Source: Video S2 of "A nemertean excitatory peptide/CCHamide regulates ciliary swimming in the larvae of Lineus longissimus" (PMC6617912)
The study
The authors look at a neuropeptide called excitatory peptide (EP), which has two forms, EP1 and EP2, in the ribbon worm (nemertean) Lineus longissimus. They soak its planktonic, ciliated pilidium larvae in synthetic peptide and examine their swimming and their cilia.

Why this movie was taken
It compares the cilia of a single larva, 2-3 weeks old, under three conditions. The larva is held by suction at its apical tip on a glass capillary under a cover slip, and the solution is exchanged around it. There is no fluorescent marker; this is greyscale transmitted-light microscopy. Six labelled panels: top row, ciliary band of an apical lobe; bottom row, ciliary band of a lateral lappet. Columns, left to right: control seawater, 5 µM EP2 (recorded about 2 min after adding it), washout (after about 15 min of fresh seawater). The panels are separate recordings shown side by side. Recording was at 50 frames per second; whether playback is slowed is not stated. No scale bar or clock.

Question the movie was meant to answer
How do the cilia of each band move in each of the three conditions, and do the conditions or the two bands differ?

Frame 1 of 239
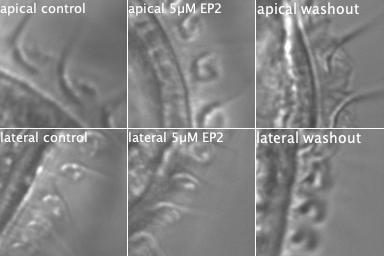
The system is the ciliary band of a pilidium, the ridge of multiciliated cells that edges the larva's lobes and lappets and both propels it and drives its feeding current. In each cilium, dynein slides the axonemal microtubules past one another to produce bending, and neighbouring cilia, coupled at least partly through the water, beat slightly out of phase as metachronal waves. In ciliated larvae generally, nerves along such bands can change beat frequency or stop the cilia; in pilidia the main band is innervated by the marginal nerve (PMC7017327). The experiment asks whether EP2, here applied in the bath rather than released by neurons, alters that control, whether any change reverses, and whether the apical and lateral bands respond alike.

At this instant, the cilia along the apical band in EP2 form compact, regularly spaced curls, only the last in view carrying a long straight shaft, and similar repeating crescents line the lateral band in all three conditions, as expected if successive groups of cilia are caught at different phases of a metachronal wave. The apical cilia in control and washout form long, bent tufts reaching well away from the epithelium, with wider gaps than in EP2. They may be paused, beating more slowly or with a longer wavelength, or seen from another angle, since the band's orientation differs between recordings. One frame shows posture only, so beating and arrest remain to be distinguished.

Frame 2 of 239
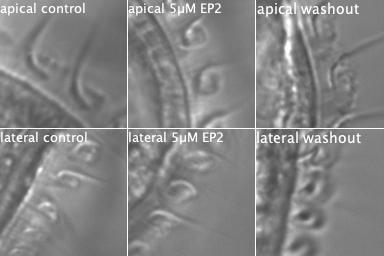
The ciliary bands are beating in all six recordings, with metachronal waves running along them, so the long apical tufts in control and washout are not paused cilia, as I had allowed; they travel too. In the apical control, each tuft pattern advances along the epithelium by roughly a quarter of the gap to its neighbour while keeping its shape. The curls in EP2 and the tufts in washout also shift, as do the crescents of the lateral band in every condition. The cilia stay anchored; what travels is the phase of their dynein-driven bending, handed from group to group, probably by hydrodynamic coupling.

EP2 has therefore not arrested either band at this moment. The apical contrast persists, with compact curls in EP2 and extended tufts before and after, which could mean an altered bend or simply a different viewing angle. One frame step cannot yield beat frequency, and sparse sampling leaves even wave direction provisional.

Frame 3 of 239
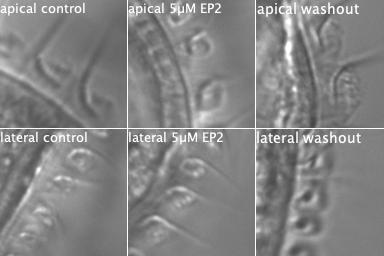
Both bands keep beating in every condition: the metachronal waves have moved on another small step, each in a steady direction along its epithelium. The repeats advance by very roughly a fifth to a quarter of their spacing, and new ones appear at the upstream end of the apical EP2 and washout bands. If successive movie frames were recorded 20 ms apart, that would mean about 10 beats per second or slightly more, but skipped frames or aliasing could change this figure.

Each repeat probably combines cilia in two phases, outstretched near the effective stroke and curled during recovery. Under EP2, lateral cilia still extend fully, with a long straight shaft beside each of the three clearest curls. Apical cilia in EP2 still look mainly curled, while control and washout show long shafts; altered bending and a different focal plane both remain possible. Apical repeats in EP2 are packed modestly closer than in control, by very roughly a fifth, and nothing here shows arrest.

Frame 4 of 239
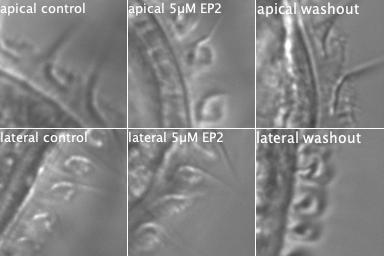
Both ciliary bands keep beating in control, EP2 and washout, and their metachronal waves advance in the same directions as before, by very roughly a fifth to a quarter of a repeat. The similar step in each band suggests that EP2 has not grossly slowed the wave at this moment, although sparse sampling could still hide a change in frequency.

The informative detail is in the apical band under EP2, where a long, straight shaft now projects from one of the upper curls well beyond the ring. The group at the far end of this band already carried one at the start, so apical cilia can extend in the peptide at more than one place, and the "mainly curled" look was partly a matter of which phase or focal plane was caught. The extended shaft is probably near its effective stroke, with neighbouring cilia folded in recovery. That weakens the case for an EP2-specific bending defect.

Lateral cilia in EP2 also still reach full extension, and neither band shows arrest.

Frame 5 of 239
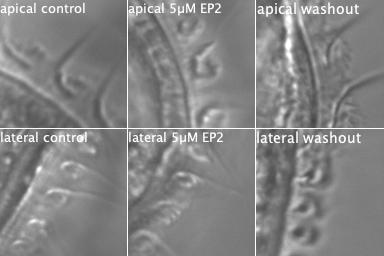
Both bands keep beating in every condition, and the metachronal waves advance another small step, very roughly a fifth to a quarter of a repeat, in the same directions as before. EP2 therefore still shows no arrest or gross slowing in either band, within the limits of this sampling.

The new detail is how phase passes between neighbouring cilia. In the apical washout band, the upstream group now shows a clear, long shaft while the next group stays outstretched and moves on. This fits extension recurring at each wave repeat. In the lateral band under EP2, the middle group, which last showed a long edge, now resolves into a fan of fine, separate lines. These are probably individual cilia slightly out of phase, perhaps folding into recovery, though a focal shift could look similar.

The apical EP2 curl still carries its projecting shaft as it travels, supporting the view that these cilia can extend in peptide.

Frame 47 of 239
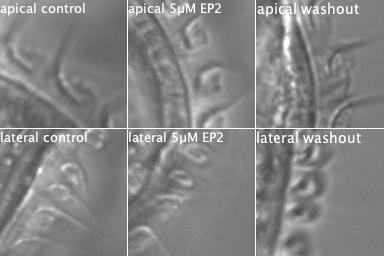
Both ciliary bands keep up continuous metachronal beating in control, EP2 and washout, with no arrest. What separates the recordings is tempo, and mainly in the apical band. If movie frames match the 20 ms camera interval, the apical cilia beat about 12.2 times per second in EP2 against 10.7 in control and 11.0 after washout, about one frame in eight to ten less per beat. The lateral band runs at about 11.6 to 11.7 in all three conditions. The ratio does not depend on the frame interval as long as all recordings share it. The smooth travel within each cycle makes aliasing less likely than I allowed earlier. This fits EP2 quickening dynein-driven beating in the apical band, though it is one larva and one recording per condition.

The apical EP2 band repeatedly alternates compact curls with long straight shafts, now visible on the lowest group, so its cilia still complete both extension and folding. Lateral cilia under EP2 and in control also extend, whereas the lateral washout band shows mostly compact curls with no peptide in the bath. Curling alone is therefore not an EP2 signature; viewing angle and focus probably explain much of it. EP2 has not stopped the axonemal motor or broken the coupling between neighbours.

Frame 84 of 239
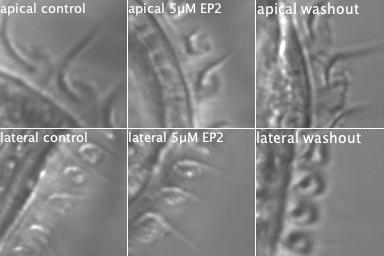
The ciliary bands keep the same steady state: dynein-driven beating continues in control, EP2 and washout, with no arrest, reversal or loss of coordination.

The apical tempo difference also holds. In EP2 the apical groups return to the same phase after four movie frames, about 12.5 beats per second at 20 ms per frame, whereas the apical control and washout need about four and a half, near 11. The lateral band gives about 11.5 to 11.7 in control and EP2 and about 10.9 in washout, so any lateral effect of EP2 is small or absent. A faster apical beat in peptide, with washout close to control, is what a reversible excitatory action on these cilia would produce.

The apical washout margin has moved slowly inward since the last sampled frame, outline and inner tissue together, by less than a tenth of the spacing between wave repeats. Slow muscle tone or drift of the held larva could do this; the control and EP2 margins have shifted little.

Under EP2, apical shafts still travel with some curls but are indistinct on others, probably because the extended cilia leave the focal plane; incomplete extension remains possible.

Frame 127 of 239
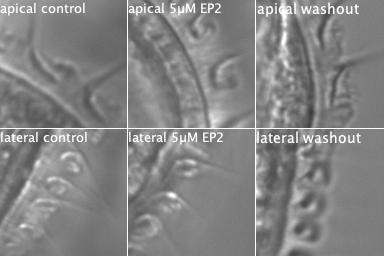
The tissue under two control bands moves abruptly in this interval, with no peptide present, while the cilia keep beating. The apical control margin jumps outward at about frames 93 to 96, by about a sixth of its wave spacing, in well under 0.1 s at 20 ms per frame, then sinks back most of the way by frame 127. The lateral control margin pulls inward from about frame 99 to 110, by more than half its wave spacing, and has recovered only part of the way. Cilia on both margins ride with the tissue and go on passing waves. Pilidia are known to flick lobes and lappets with larval muscle (PMC3751302, in another species), so a twitch is plausible, but slipping on the capillary could look similar. The apical EP2 lobe moves differently, drifting outward from about frame 85 to 120 and staying out; slow flexing or drift could explain it.

Tempo still differs in the apical band: about 13 beats per second in EP2, slightly inflated by tissue moving with the wave, against about 11 in control and washout. Lateral EP2 runs near 12 and lateral washout near 11; lateral control is too disturbed to measure.

In EP2 the apical waves also alternate for part of this interval, one bringing a long shaft past a given place and the next almost none. A static focal plane alone would not produce that.

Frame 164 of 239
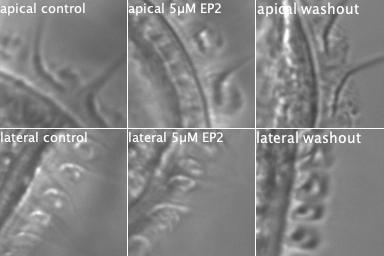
All six bands keep beating metachronally, with no arrest, and the apical band in EP2 remains the fastest. It returns to the same phase after four movie frames, about 12.7 beats per second at 20 ms per frame. Apical control and washout fall short of a full repeat in that time, at about 10.9 and 11.2. The three lateral recordings lie close together, about 11.6 to 11.8. EP2 therefore appears to quicken dynein-driven beating in the apical band and not measurably in the lateral one.

The apical EP2 band also helps separate viewing effects from bending effects. Early in this interval an upper curl carries a shaft on every second wave, at nearly the same place, as if successive beats or neighbouring sets of cilia alternated in posture. By frame 164 the upper curl shows little shaft on successive waves, whereas those passing farther along carry a long, straight one, which fits a band that curves through the focal plane. Both effects probably operate, and neither requires a failure to extend.

The apical EP2 lobe eased partly inward near frame 138 and then returned to its outward position. The control tissue has nearly settled after its sudden movements, the lateral margin resting slightly inside where it began.

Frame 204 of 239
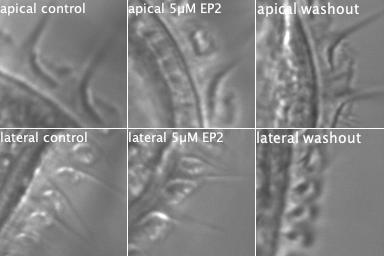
The ciliary bands are still in steady metachronal beating, so dynein keeps driving bending in both bands under control, EP2 and washout. The apical gap persists: about 12.4 beats per second in EP2 at 20 ms per frame, against 11.0 in control and 11.5 in washout. The lateral recordings lie between 11.1 and 11.4 and no longer separate in any order. Each later interval has put apical EP2 ahead, so cycle-to-cycle variation or sampling error is a poor explanation for it, although a single larva cannot exclude other differences between recordings.

The apical EP2 lobe has eased partly back inward, epithelial edge and inner tissue together, while its cilia keep beating. Relaxation of larval muscle or drift of the held larva could do this. The highest apical EP2 curl showed a short shaft one beat earlier but none now, at much the same place, so successive waves differ in posture or focus and the bending is not fixed. Lateral cilia under EP2 and in control still reach long, straight extension, whereas lateral washout stays compact and has blurred, probably from focus.

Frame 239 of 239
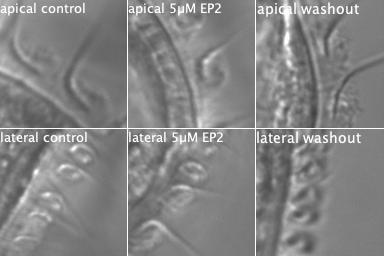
Metachronal beating continues to the end in both bands under control, EP2 and washout, with no visible arrest, uncoupling or reversal. Apical EP2 still completes a beat in about four movie frames, 12.6 per second at 20 ms each, while apical control and washout take about four and a half, close to 11. The shortfall I kept seeing in apical control is therefore a real difference in tempo. Lateral EP2 is at about 11.7, against 11.1 in control and 10.7 in washout; that lateral difference is small and was absent in other intervals, so I would not call it an effect.

The uppermost apical EP2 curl starts with almost no shaft and shows a longer one as the wave carries it along the band, again suggesting that extension moves into focus, not that bending is impaired. Lateral washout is now clearer and shows a faint shaft beyond one curl, so its compactness was probably partly an effect of focus.

The apical EP2 lobe has eased farther inward, nearly to where it began, while beating continues, from slow muscle relaxation or drift.

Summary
A pilidium's ciliary bands are ridges of multiciliated cells. Axonemal dynein bends each cilium, and neighbouring cilia beat slightly out of phase, probably coupled partly through the water, so waves of extension and curling travel along the epithelium. Both bands beat throughout in control, EP2 and washout (frames 1 to 239, about 4.8 s if each movie frame is 20 ms), each wave keeping one direction. I saw no arrest, reversal or lost coordination. The apical band beat faster in EP2 than before or after it.

The tissue beneath was less steady. The apical control margin jumped outward at about frames 93 to 96 and sank back over roughly 50 or more frames; the lateral control margin pulled inward at about frames 99 to 110 and had largely returned by about 140, resting slightly inside its first position. The apical EP2 lobe drifted outward from about frame 85 to 120, stayed out apart from a partial return near 138, and eased back after about 190. Cilia kept beating through all of this.

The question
In this larva, EP2 goes with a faster apical beat. At 20 ms per frame, five successive stretches of the movie average 10.9 beats per second in apical control (SD 0.1), 12.6 in EP2 (0.4) and 11.2 after washout (0.5), an increase of about 13 to 16%. Apical EP2 was the fastest in every interval, including the first 72 frames, when its tissue was nearly still (12.2 against 10.7 and 10.9), so tissue movement does not explain it. The percentage holds for any frame interval shared by the recordings. Washout returns to near control, as expected of a reversible action. The lateral band averages 11.5, 11.6 and 11.1, a difference within its variation, so I see no clear lateral effect. The apical band may therefore be more responsive, but lateral control was already faster than apical control. One larva and one recording per condition cannot exclude differences in time, site or handling. In other larvae neuropeptides can raise beat frequency, as most of those tested in the annelid Platynereis do (PMC7017327); whether EP2 acts here on ciliated cells or through nerves is not shown. Apical cilia in EP2 extended long shafts (frames 1, 4, 164, 239), so their curled look is not a demonstrated bending defect.

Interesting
First, both control recordings show abrupt tissue movement without peptide, outward in the lobe and inward in the lappet. Pilidia flick lobes and lappets with larval muscle when feeding (PMC3751302, another species), so twitches are plausible; slipping on the capillary could look similar. The waves run on through both movements, which argues against a break in the recording. I am confident of the displacement, not its cause. Muscle calcium imaging, or repeating it with muscle blocked, would test this.

Second, apical wave repeats are about twice as widely spaced as lateral ones at similar tempo, so apical waves travel faster along the epithelium. Apical EP2 repeats began closer together than in control, by roughly a fifth, and widened later as the lobe moved. Longer or differently spaced cilia could explain the first, a changing view the second. I am moderately sure, assuming equal magnification. Calibrated imaging of both bands in several larvae, with ciliary lengths measured, would test it.

Third, between about frames 94 and 152 the apical EP2 band showed a long shaft on every second wave at one place, giving a weaker rhythm at half the beat frequency. Two sets of cilia in alternating posture, or a beat that alternates across the focal plane, could cause this. I am sure of the alternation but not that it is peptide-specific, because overtones of the beat obscure the same test in control and washout. Higher frame rates at several focal depths would distinguish them.

